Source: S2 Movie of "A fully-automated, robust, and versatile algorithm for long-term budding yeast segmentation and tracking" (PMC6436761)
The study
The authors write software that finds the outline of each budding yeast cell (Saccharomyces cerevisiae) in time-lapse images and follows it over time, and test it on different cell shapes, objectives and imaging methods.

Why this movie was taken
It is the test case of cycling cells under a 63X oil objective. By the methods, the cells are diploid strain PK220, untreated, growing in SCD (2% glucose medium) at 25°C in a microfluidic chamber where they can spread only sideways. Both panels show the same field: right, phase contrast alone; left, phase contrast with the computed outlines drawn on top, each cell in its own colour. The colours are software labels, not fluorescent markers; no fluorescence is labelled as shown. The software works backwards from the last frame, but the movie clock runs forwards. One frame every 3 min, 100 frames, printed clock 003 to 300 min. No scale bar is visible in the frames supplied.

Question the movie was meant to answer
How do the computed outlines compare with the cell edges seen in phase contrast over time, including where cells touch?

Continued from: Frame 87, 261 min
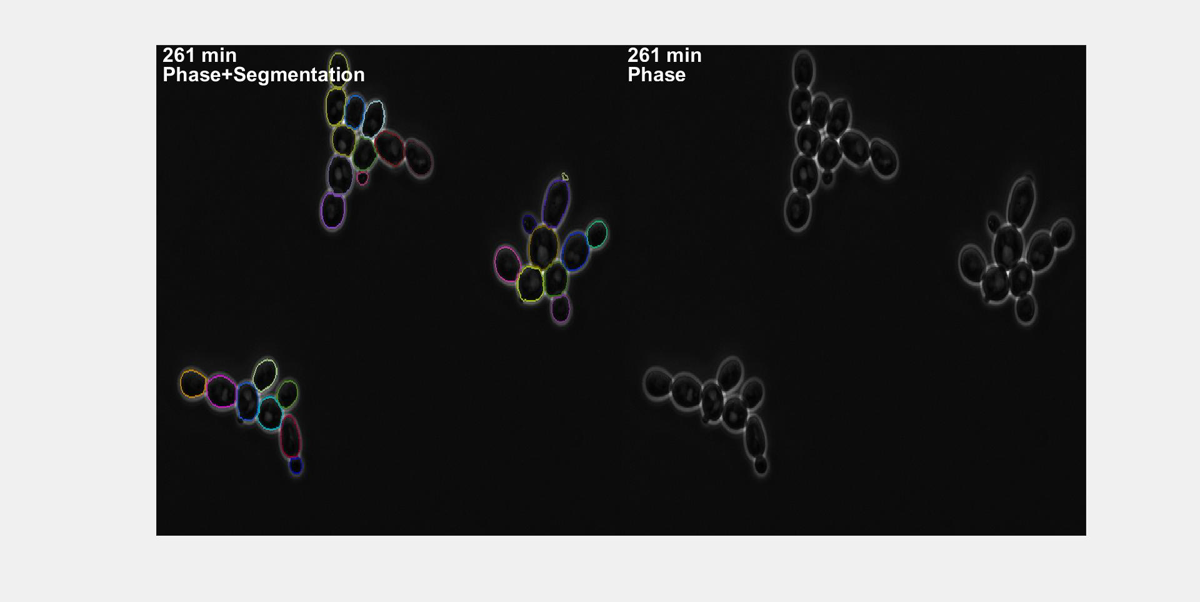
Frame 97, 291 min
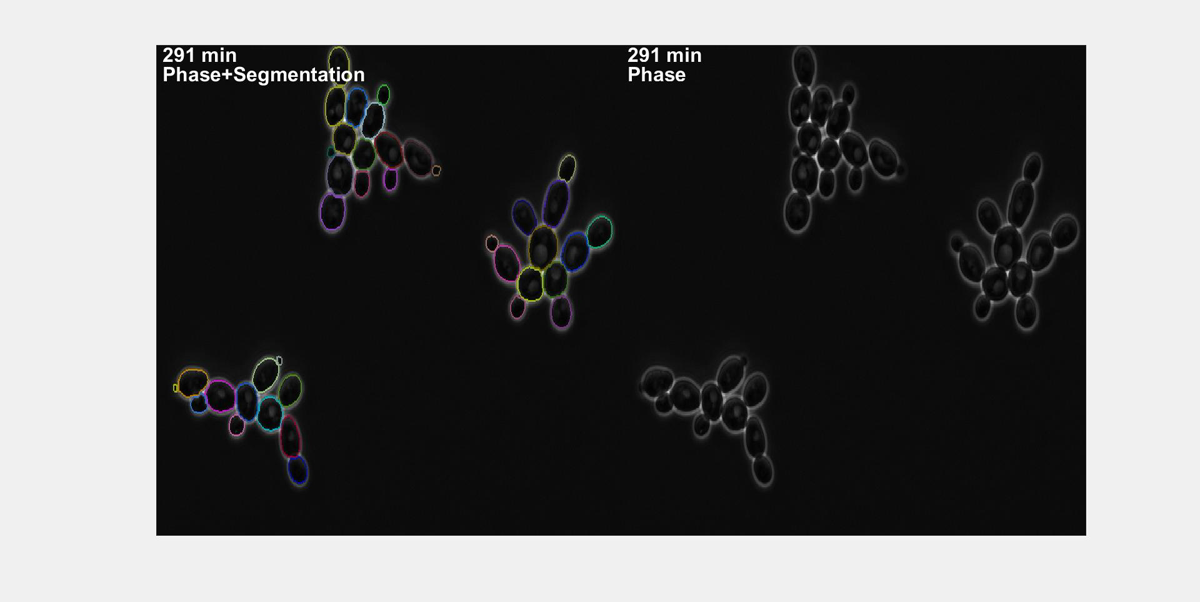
Budding now spreads through all three groups, mostly with mothers slightly ahead of their daughters. The right-hand mother's third bud is distinct by about 264 min, some 90 min after her second against about 160 for her first interval. This again suggests the early slow cycle was not lasting. Her second daughter buds at her free end by 276–282 min. The elongated daughter's tip bud is confirmed.

In the lower-left group, the larger founder's third bud is also confirmed, roughly 80 min after her second, and her first daughter rebuds beside her earlier neck by 276 min, after a similar interval. In the upper group, the smaller founder's first and second daughters both bud by 267 min, and her granddaughter buds at the free tip by about 285 min. Each rebudding implies that the mother's previous bud has probably divided, yet the cells stay attached.

The larger founder's first daughter lags. No second bud can be assigned to her with confidence more than 160 min after her first, yet her body is about half again larger than at 141 min, probably a prolonged G1. Her own daughter is also unbudded.

New contours mostly close as rims sharpen. The two late lower-left tip outlines have weaker phase support. By 288–291 min the upper group's fragment between the larger founder and her first daughter overlies a faint rounded body, probably a bud, with its mother uncertain.

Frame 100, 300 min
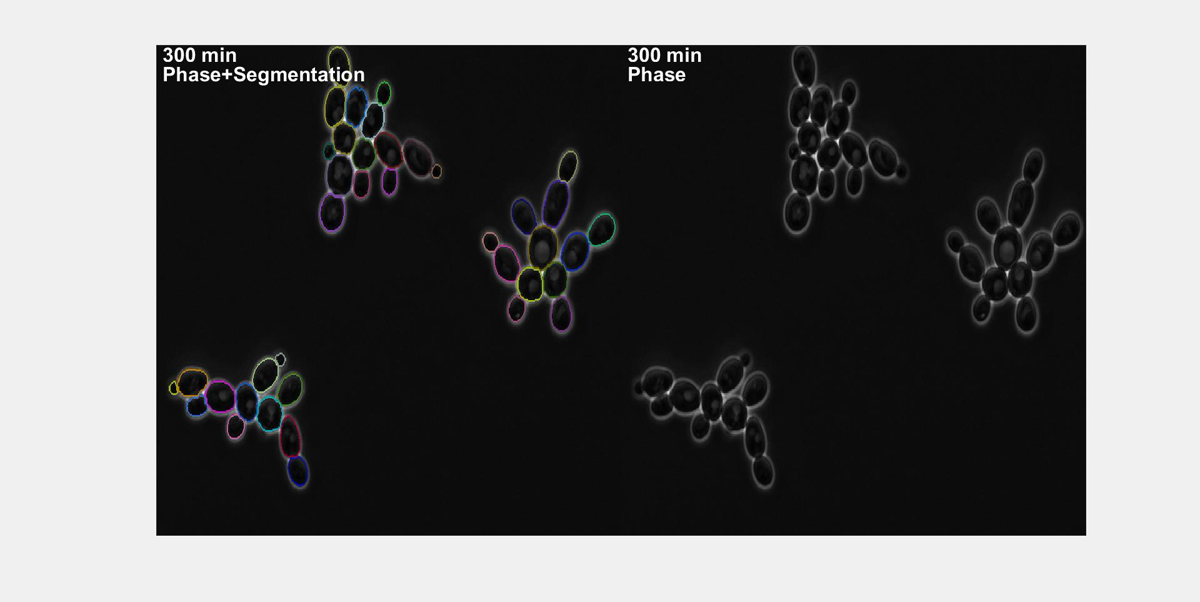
The colony is still dividing without an evident slowdown, and these last minutes go mostly into enlarging young buds. The upper group's doubtful fragment marks a real bud, now a small rounded body with its own rim between the larger founder and her first daughter. It is more likely the founder's fourth bud: it first appeared against her flank, and the roughly 90 min since her third matches her earlier intervals, although it touches both cells. If so, her first daughter has still not rebudded some 170 min after her only bud, and that daughter's own offspring has never budded, so not every lineage keeps the common pace. The two late lower-left tip buds are now discernible in phase too, and the other small buds enlarge slightly while most mothers barely change, as expected if secretion is still polarised.

No further bud site is clear. About 39 outlined bodies, buds included, descend from six founders, and 15 were present at 150 min, giving a doubling time near 110 min in both halves of the movie.

The new bud's outline nearly closes as its rim sharpens. Borders hold at crowded contacts, so agreement is weakest at bud emergence, when phase offers little edge to follow.

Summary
Budding yeast grow by polarising secretion: in other work, Cdc42 directs actin and vesicles to one site, so new wall and membrane build a bud while the mother's size changes little. Three attached pairs, six cells, are present at 3 min, the smaller partners having about half to three-quarters of the larger ones' area. The larger partners of two pairs bud by 12–18 min and that of the third by 66 min. The smaller partners first grow as whole cells, the lower-left one doubling in area, and bud about 30–60 min after their companions, fitting the longer G1 of daughters (PMC2756959). Second-generation budding is under way by 129–141 min and reaches all groups by 180 min. Most budding intervals are near 80–120 min. The right-hand founders take about 150–160 min between first and second buds, and the upper group's first daughter probably has not rebudded by 300 min, some 170 min after her first bud. Third buds appear from about 195 min. By 300 min there are about 39 outlined bodies, buds included, a doubling time near 110 min without slowing. Division is inferred from rebudding; nuclei, septins and cytokinesis are not visible.

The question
The movie answers this for clear edges, but not for true wall positions. Around established cells, the outlines follow the phase rim closely. On free edges they lie about 8% of a cell's width inside the brightest part of the rim, evenly around each cell. The same inset is a larger share of a bud's width, about 14%, so small buds are probably underestimated. Touching cells stay separate, with borders at necks and contacts, as in the right-hand trio at 63 min and the crowded groups at 246 and 300 min. Agreement is weakest at bud emergence, when little phase edge exists: the extra outline at 3 min precedes its visible bud, and at 180 min fragments only partly match faint buds. Most such fragments become closed outlines as rims sharpen, as expected of backward tracking. The bright rim is an optical halo, so without an independent wall marker exact contact positions cannot be verified.

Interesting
1. Daughter delay tracks relative size. In 11 mother–daughter pairs, daughters of about 0.8–0.95 times their mother's area bud 11–27 min after she rebuds, and those larger than she is within about 10 min, once even before her. This fits size control at Start, but the pairs are related and few. Whi5 imaging with volume measurements, and *ace2* or *ash1* mutants, could test it.

2. Size alone does not explain the slow cells. Both right-hand founders stay constant while their first buds grow, then swell by about a fifth to a quarter before rebudding; the upper group's first daughter swells by about half. A long G1 after a timely division would do this; late division with depolarised growth or vacuole swelling could too. The growth is secure, the cause speculative. Whi5, septin and nuclear markers would decide.

3. Daughters mostly bud first at the free end, whereas some second buds arise beside an earlier neck (249–258 and 276 min). This fits bipolar landmarks, Bud8 distally and Rax1/Rax2 at old division sites (PMC3577668). Confidence is moderate. Bud-scar staining and *bud8* or *rax2* mutants would test it.

4. Relatives remain attached through repeated budding, forming branched chains. Septum degradation may be incomplete, for instance if Amn1 lowers Ace2 (PMC6181423), or confinement may simply hold separated cells together. Attachment is clear, its cause uncertain. Comparing sonicated or shaken liquid cultures, chitinase treatment and *AMN1* genotype would distinguish these.

